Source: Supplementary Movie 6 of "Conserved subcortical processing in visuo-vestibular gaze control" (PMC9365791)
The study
The authors examine how visual and vestibular signals act on eye movements in lampreys (adult river lampreys and some young adult sea lampreys; the species in this movie is not stated). Much of the work uses an isolated preparation of brain and rostral spinal cord with eyes, extraocular eye muscles and vestibular organs left in place, kept in cooled artificial cerebrospinal fluid.

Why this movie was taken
It is a check on the recording method. The anterior octavomotor nucleus (AON), one of the vestibular nuclei, is stimulated electrically while the eye is filmed and muscle activity (EMG) is recorded from the dorsal rectus, an extraocular muscle, with a tungsten microelectrode. No fluorescent marker is used. Left: camera view of the eye with coloured dots, which appear to be position-tracking labels (the study tracks with DeepLabCut). Right: traces drawn as the movie runs; black is the dorsal rectus EMG, blue is the eye trajectory. Stimulus strength, frame timing and scale are not given for this movie.

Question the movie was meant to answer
How does the electrical activity recorded in the dorsal rectus relate to actual movement of the eye when the AON is stimulated?

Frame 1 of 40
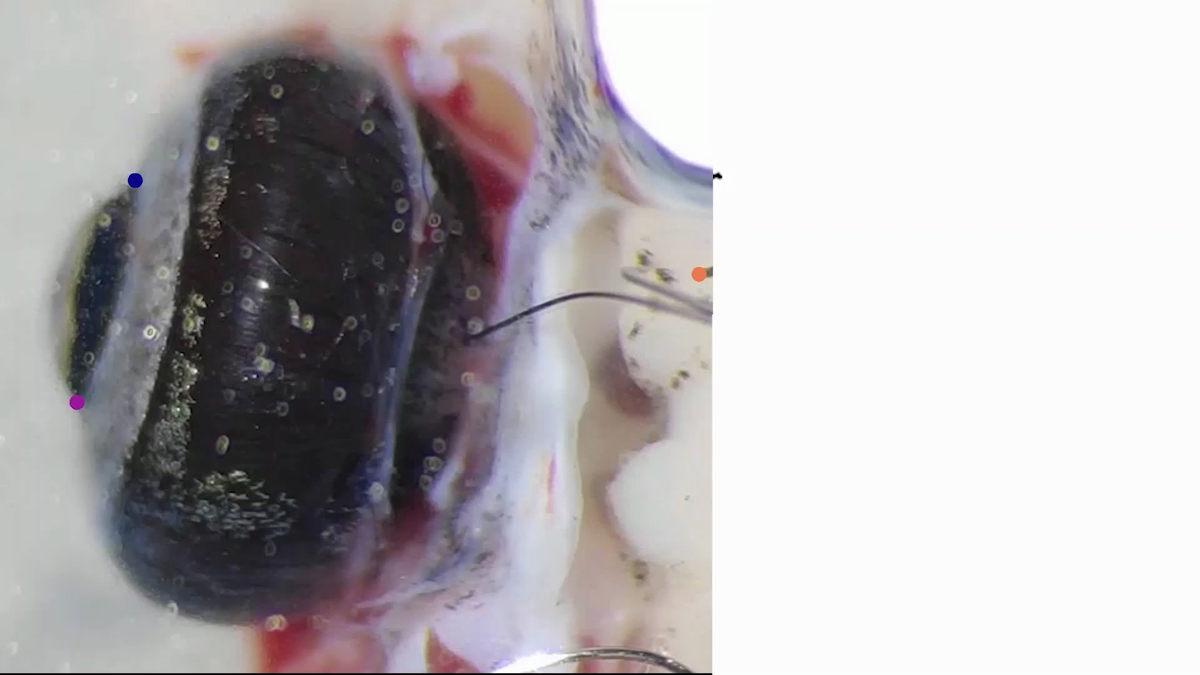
The lamprey eye is at the output end of a short vestibulo-ocular pathway. Vestibular organs in the otic capsule normally report head movement to the octavomotor nuclei, including the AON. These drive oculomotor neurons in the brainstem, whose axons release acetylcholine onto the extraocular muscle fibres. Fibre action potentials, which the EMG picks up, trigger calcium release and force, and the muscle turns the globe so that gaze opposes the head's motion. The dorsal rectus, supplied by the oculomotor nerve, generally pulls the eye upward.

Here current delivered to the AON will replace the vestibular signal, so the head can stay still. The test is whether electrical activity in this one muscle predicts how the eye actually moves, given that other muscles and the passive elasticity of the orbit also act on the globe.

The heavily pigmented globe sits in its orbit beside pale cranial tissue, with the lens and cornea facing away from the head and tracking labels at the edges of the pupil region. A fine wire reaches the medial side of the globe, probably the EMG electrode in the dorsal rectus. The traces have barely begun, so this frame gives only a starting eye position; it cannot show whether the muscle is silent or holding resting tone.

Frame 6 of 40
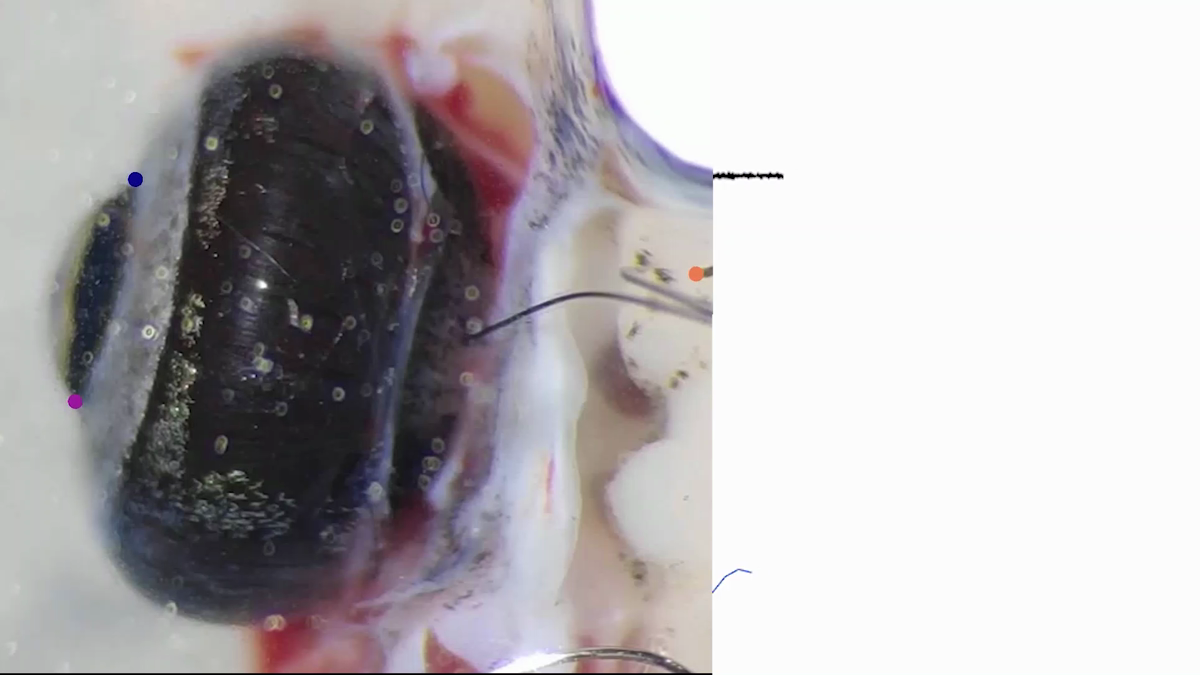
The dorsal rectus is at rest, and the oculomotor neurons driving it are probably quiet or firing too little to register. Its EMG is now long enough to read as a flat baseline with only low, even noise and no bursts, so no AON stimulus has yet evoked a visible response in this muscle. The recording settles part of what the first frame left open: there is no strong ongoing discharge, although weak tonic firing of a few fibres could hide in the noise.

The globe keeps its position in the orbit, with no visible rotation. The eye trajectory does rise slightly and level off, but the EMG shows no matching activity, and the globe and the label beside the cranial tissue shift by similarly tiny amounts. Slight drift of the preparation or tracking jitter therefore explains it better than contraction. Resting eye position is probably held by passive orbital elasticity plus any residual muscle tone, giving a baseline for judging an evoked movement.

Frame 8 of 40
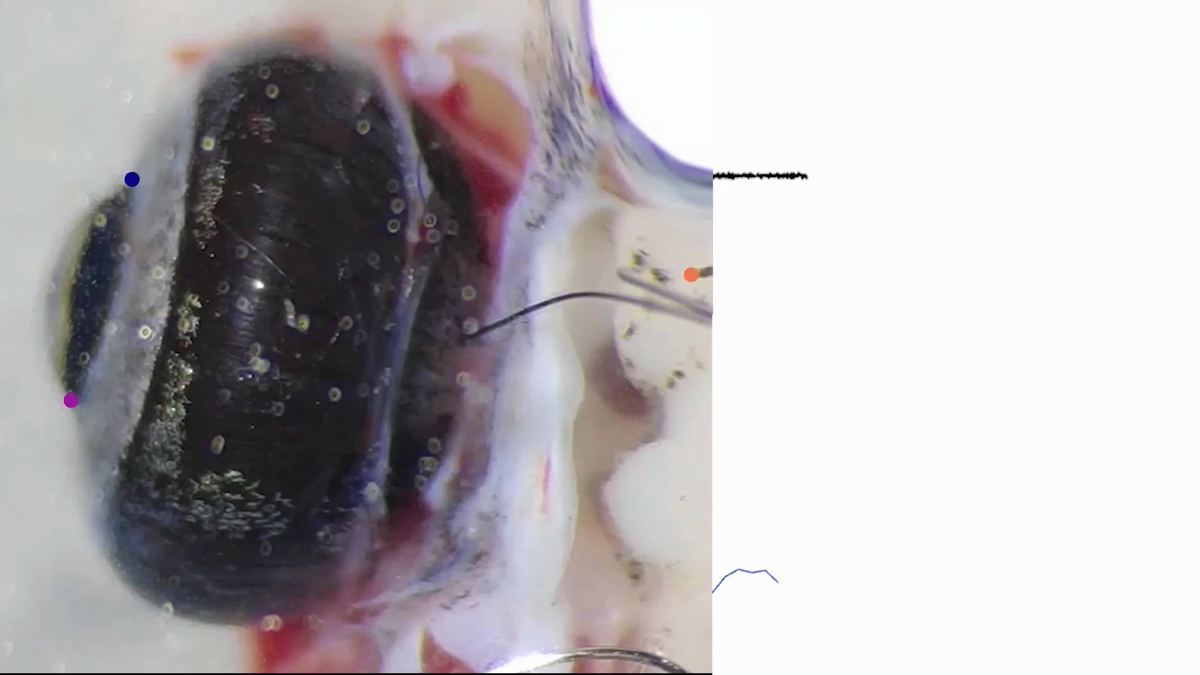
The dorsal rectus stays electrically quiet, so the AON-to-oculomotor pathway still shows no sign of driving this muscle. Its EMG extends as the same flat, low-noise baseline.

The eye trajectory dips slightly, but this is probably not an eye movement. Both pupil-edge labels shift together a tiny distance away from the head with their spacing and tilt kept, and the electrode wire and nearby cranial tissue shift by about the same amount. A muscle turning the globe should instead move it relative to the orbit. Slow movement of the whole preparation, perhaps from fluid flow or settling tissue, fits better, and it supports the earlier reading of the first small rise as drift or jitter. A silent dorsal rectus alone could not rule out another extraocular muscle, but the shared shift of eye and head argues against one. These fluctuations set the background that an evoked movement must exceed.

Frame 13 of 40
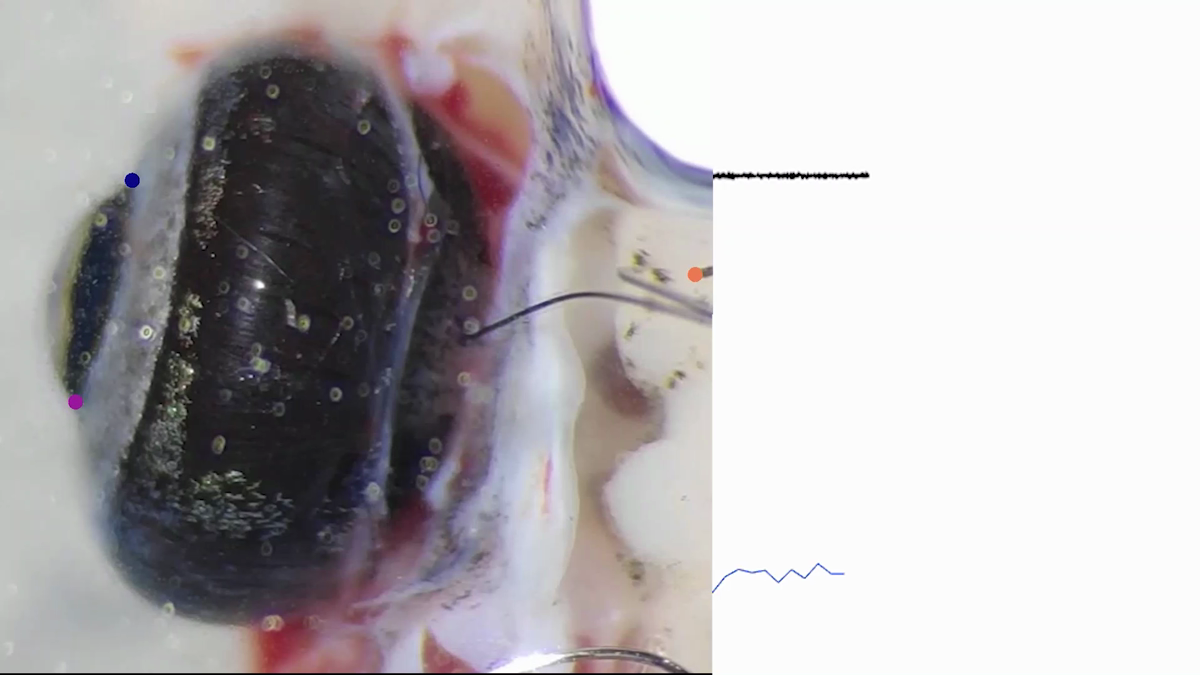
The dorsal rectus remains at rest, and the AON still evokes no detectable response. Its EMG extends as the same low, even baseline without bursts, so there is no sign that oculomotor neurons are recruiting its fibres in numbers. Either no stimulus has been delivered yet or any given is below threshold; the frames cannot tell which.

The globe also holds still in its orbit. The whole preparation, or the camera, first stays displaced slightly away from the head side and then begins to slide back, but pigment, back rim, wire and cranial tissue all move by the same amount, so no muscle is turning the eye relative to the head. The eye trajectory zigzags around one level, reversing within a frame or two. The pupil-edge labels wander by a few pixels against the tissue they mark, so the zigzag is tracking jitter on top of the shared drift.

The quiet muscle and stationary eye agree, but only at rest. Whether EMG activity predicts movement remains untested until the muscle fires.

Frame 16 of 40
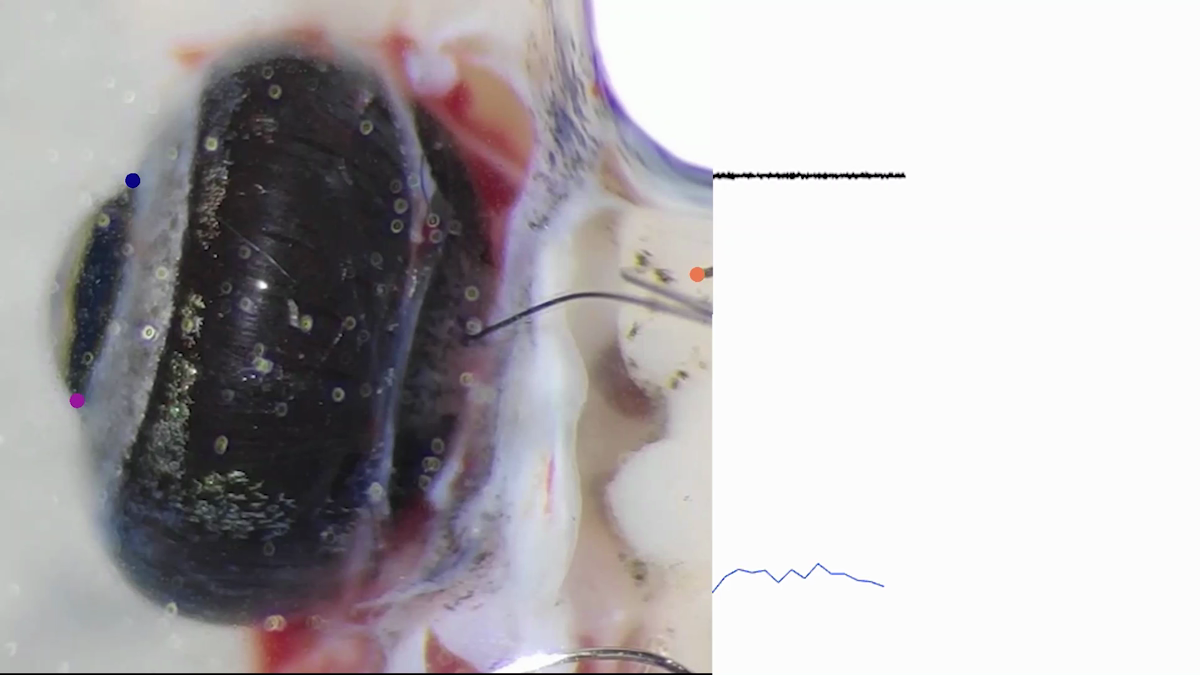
The dorsal rectus stays electrically silent, so the AON still gives no sign of recruiting its motor neurons: the EMG extends as the same even baseline with no burst.

The globe's pigment, its back rim, the electrode wire and the cranial tissue all creep slightly toward the head by the same amount, and the globe does not move relative to the head. Settling or drift of the preparation, or of the camera, therefore explains the creep, not a muscle.

The eye trajectory now slides gently in one direction instead of reversing. It follows the distance between the upper pupil-edge label and the label over the cranial tissue, so a shared drift should cancel out. Here the cranial label moves with the tissue while the upper pupil-edge label hardly follows, which makes the eye seem to turn outward although its pigment does not. Imperfect label tracking is thus the likeliest cause of the slide; weak pull from an unrecorded muscle would have moved the globe in its orbit.

The trace can therefore change without EMG and without eye movement. A neural response should stand out as a larger, faster movement of the globe relative to the head.

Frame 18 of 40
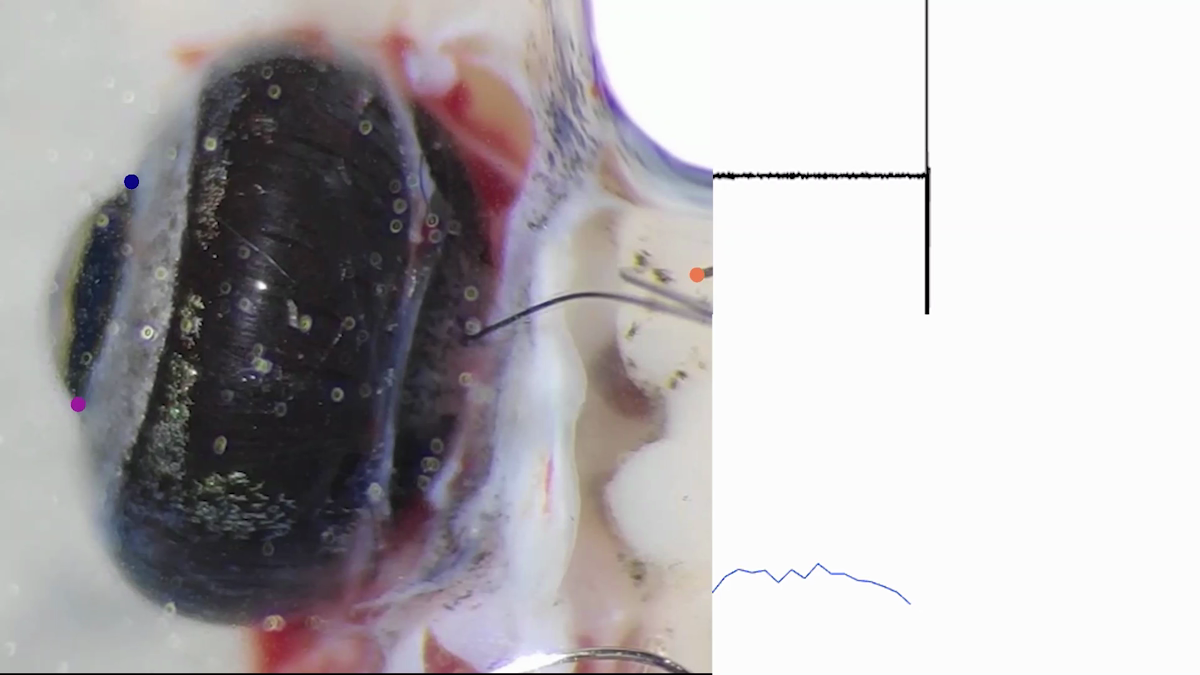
The AON has probably just received its first stimulus. The dorsal rectus EMG stays flat until an abrupt, near-vertical deflection that swings in both directions and runs off the top of the plot. This shape fits stimulus current spreading through the tissue to the electrode better than muscle fibres firing, whose asynchronous potentials would usually build a ragged burst. A very synchronous muscle response could still be mixed into or hidden by it, so motor neuron recruitment is not yet established from the EMG alone.

The globe, however, already gives a first hint of movement. Pigment and back rim in its lower part shift one to two pixels toward the head while the cranial tissue shifts slightly the other way; the upper part stays with the head. This is small but well above the wobble seen before, so force may have begun to build within the same frame. The lower part could lead because the eye starts to twist, or merely because some cameras expose lower rows later.

The eye trajectory falls a little more steeply, but its drawn end predates the deflection, so the fall belongs to the earlier label jitter. A short delay is expected, because the signal must cross synapses to the oculomotor neurons and then the neuromuscular junction; here it looks shorter than about one frame.

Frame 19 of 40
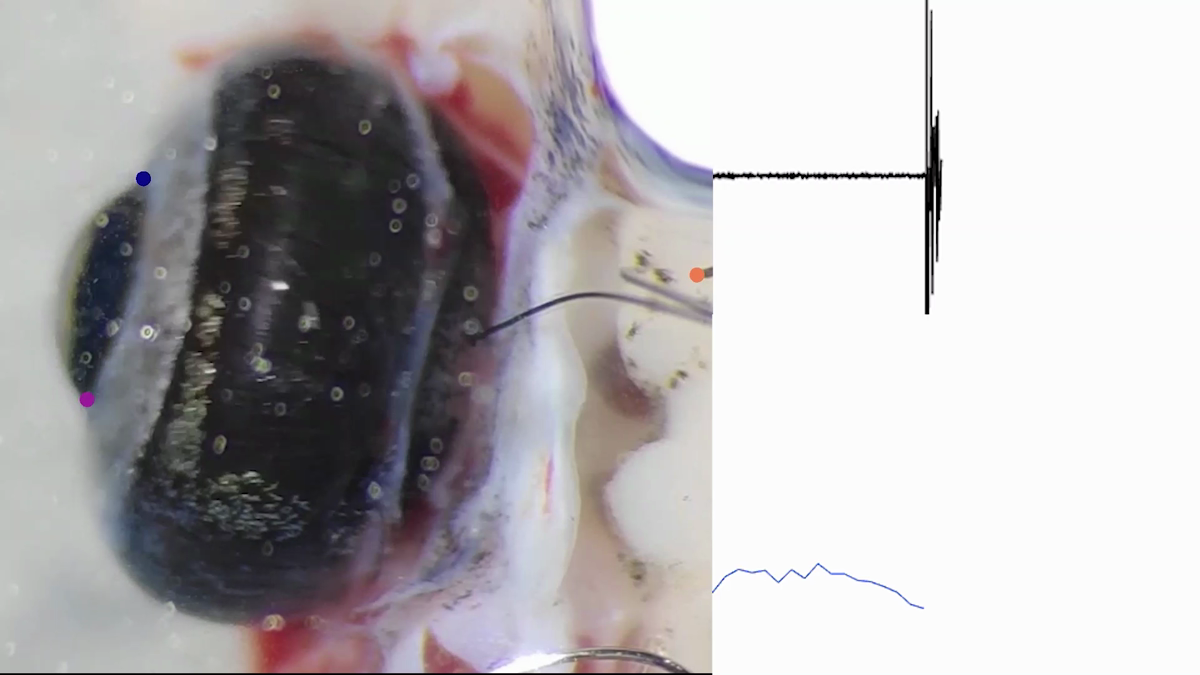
The dorsal rectus is now probably firing and the eye is moving fast, so the pathway from AON through oculomotor neurons to muscle appears to be driven. After the first sharp deflection, the EMG does not return to baseline: uneven spikes follow in both directions, mostly smaller, as expected when many fibres fire slightly out of step. The earliest tall ones may still be stimulus current.

The globe's surface, both pupil-edge labels and the wire's visible entry point shift toward the head, while the cranial tissue and its label stay put. Streaked pigment shows the globe moving during the exposure, unlike the earlier creep of the whole preparation. The pigment facing the camera moves roughly one and a half to two times as far as the pupil-edge labels, as a turning globe would; the labels and back rim also go headward, suggesting some retraction as well. If the camera looks from above, this fits upward rotation by the dorsal rectus, though other muscles may help.

The drawn trajectory still ends around stimulus onset and so does not yet show this movement.

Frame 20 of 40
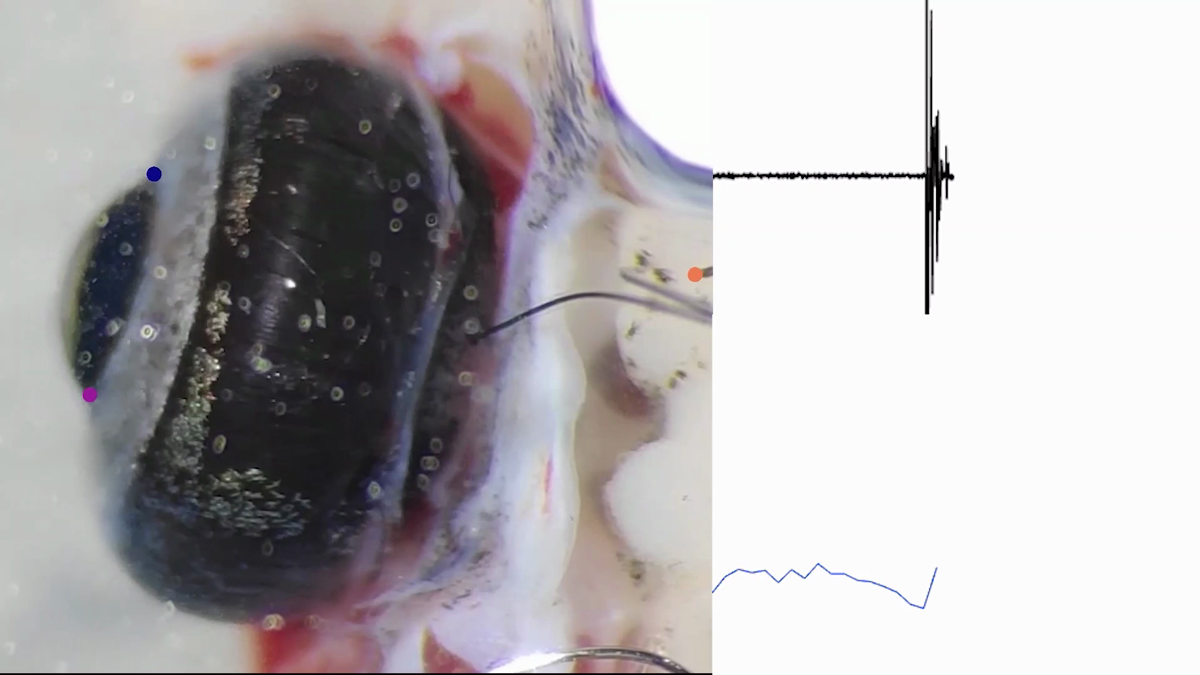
The dorsal rectus burst is already fading while the eye keeps turning, as expected if force outlasts the fibres' action potentials. The EMG adds one smaller volley, then returns close to baseline, so oculomotor drive to the recorded fibres has probably dropped sharply. Calcium released during the burst takes longer to clear, and the globe and orbital tissue add mechanical lag, so movement can continue.

The globe's surface pigment shifts further toward the head and is sharper than before, suggesting that rotation is slowing. The tissue at the back rim bows toward the head. The eye trajectory reverses its slow decline with a steep jump, much faster than the earlier drift. Its drawn end trails the EMG, so it probably does not yet include the latest displacement.

One pupil-edge label moves clearly more than the other, so the eye also tilts within the viewing plane. Uneven dorsal rectus pull or other AON-driven muscles could cause this; one muscle's EMG cannot distinguish them.

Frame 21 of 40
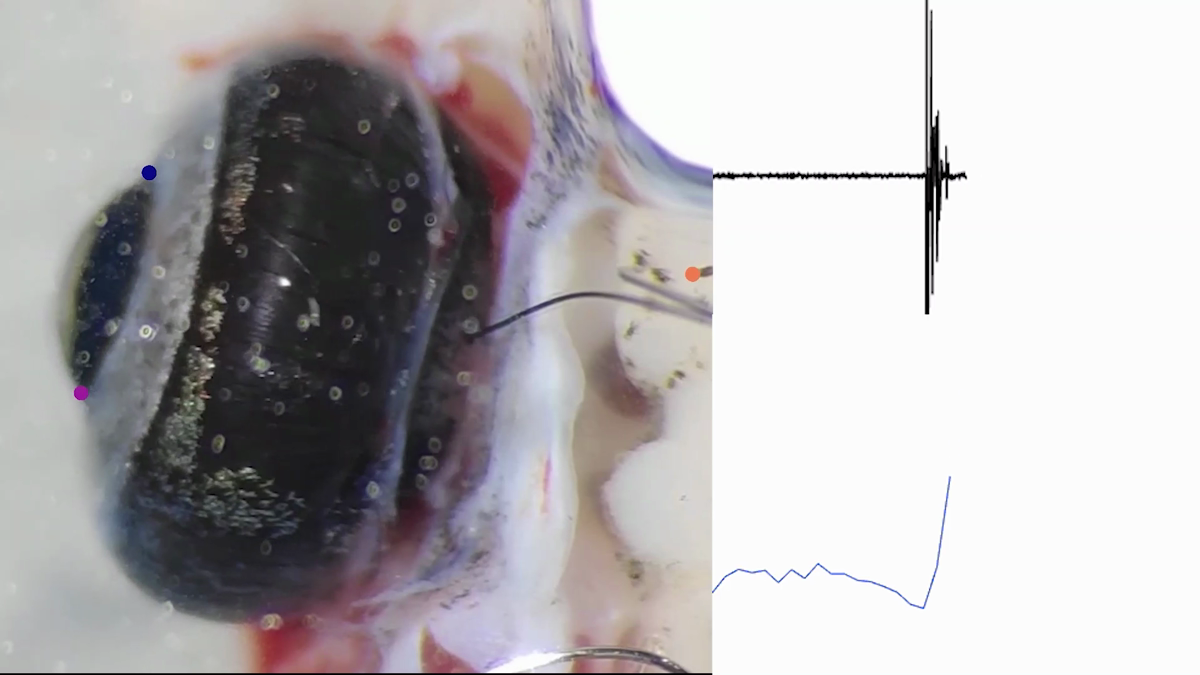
The dorsal rectus has stopped firing detectably, and the eye has begun to relax back. The EMG adds only flat baseline after the last small volley, so the evoked oculomotor drive to the recorded fibres has probably ended. Muscle force presumably falls as calcium is pumped back into the sarcoplasmic reticulum, letting stretched orbital tissue and perhaps opposing muscles return the globe. An active pull by an unrecorded antagonist would look similar.

The globe's front pigment and its back rim both shift away from the head by similar amounts, while the cranial tissue barely moves, so rotation and any retraction are probably undoing themselves together. The return is uneven: the lower pigment and lower pupil-edge label move back more than the upper ones, so the eye's tilt within the viewing plane is still growing slightly even as the globe returns. Force may last longer where the muscle acts on the upper part, or a second muscle may relax more slowly.

The eye trajectory still climbs steeply because it is drawn about two frames late and smoothed over three; it shows the earlier turn toward the head. Movement therefore outlasts the burst, as expected of a brief muscle twitch.

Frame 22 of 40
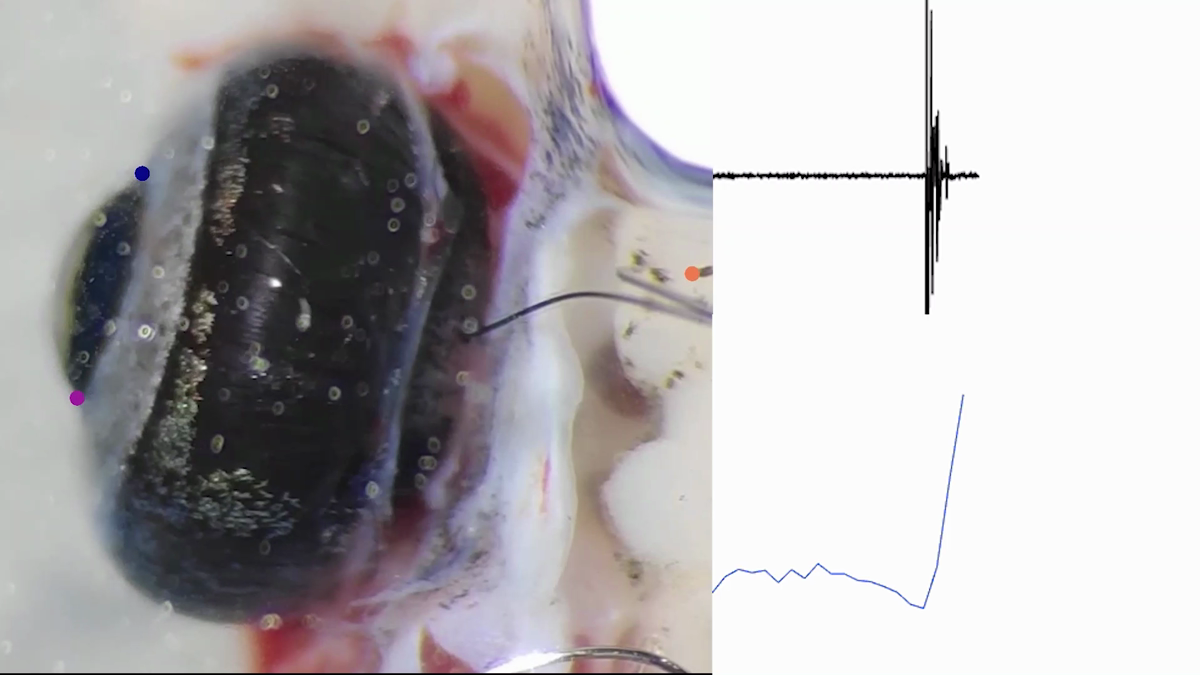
The globe keeps relaxing back while the dorsal rectus stays electrically silent, as expected if muscle force is decaying and stretched orbital tissue is restoring the eye. The EMG adds only flat baseline, so no second volley from the oculomotor neurons to the recorded fibres is visible. Front pigment, back rim and both pupil-edge labels all move further from the head, while the wire entry and cranial tissue barely move. The upper part of the globe now returns faster than the lower, so the in-plane tilt has started to reverse. Rotation within the orbit is unwinding, probably with outward recoil of the whole globe. An unrecorded antagonist could still assist.

The eye trajectory nevertheless climbs almost as steeply as before, although the globe has now been returning for two frames. This is a delay in the plot, not a second pull: the trace follows the distance between the upper pupil-edge label and the cranial label, averaged over three frames and drawn two frames late. It is therefore still reporting the frames around the strongest headward turn.

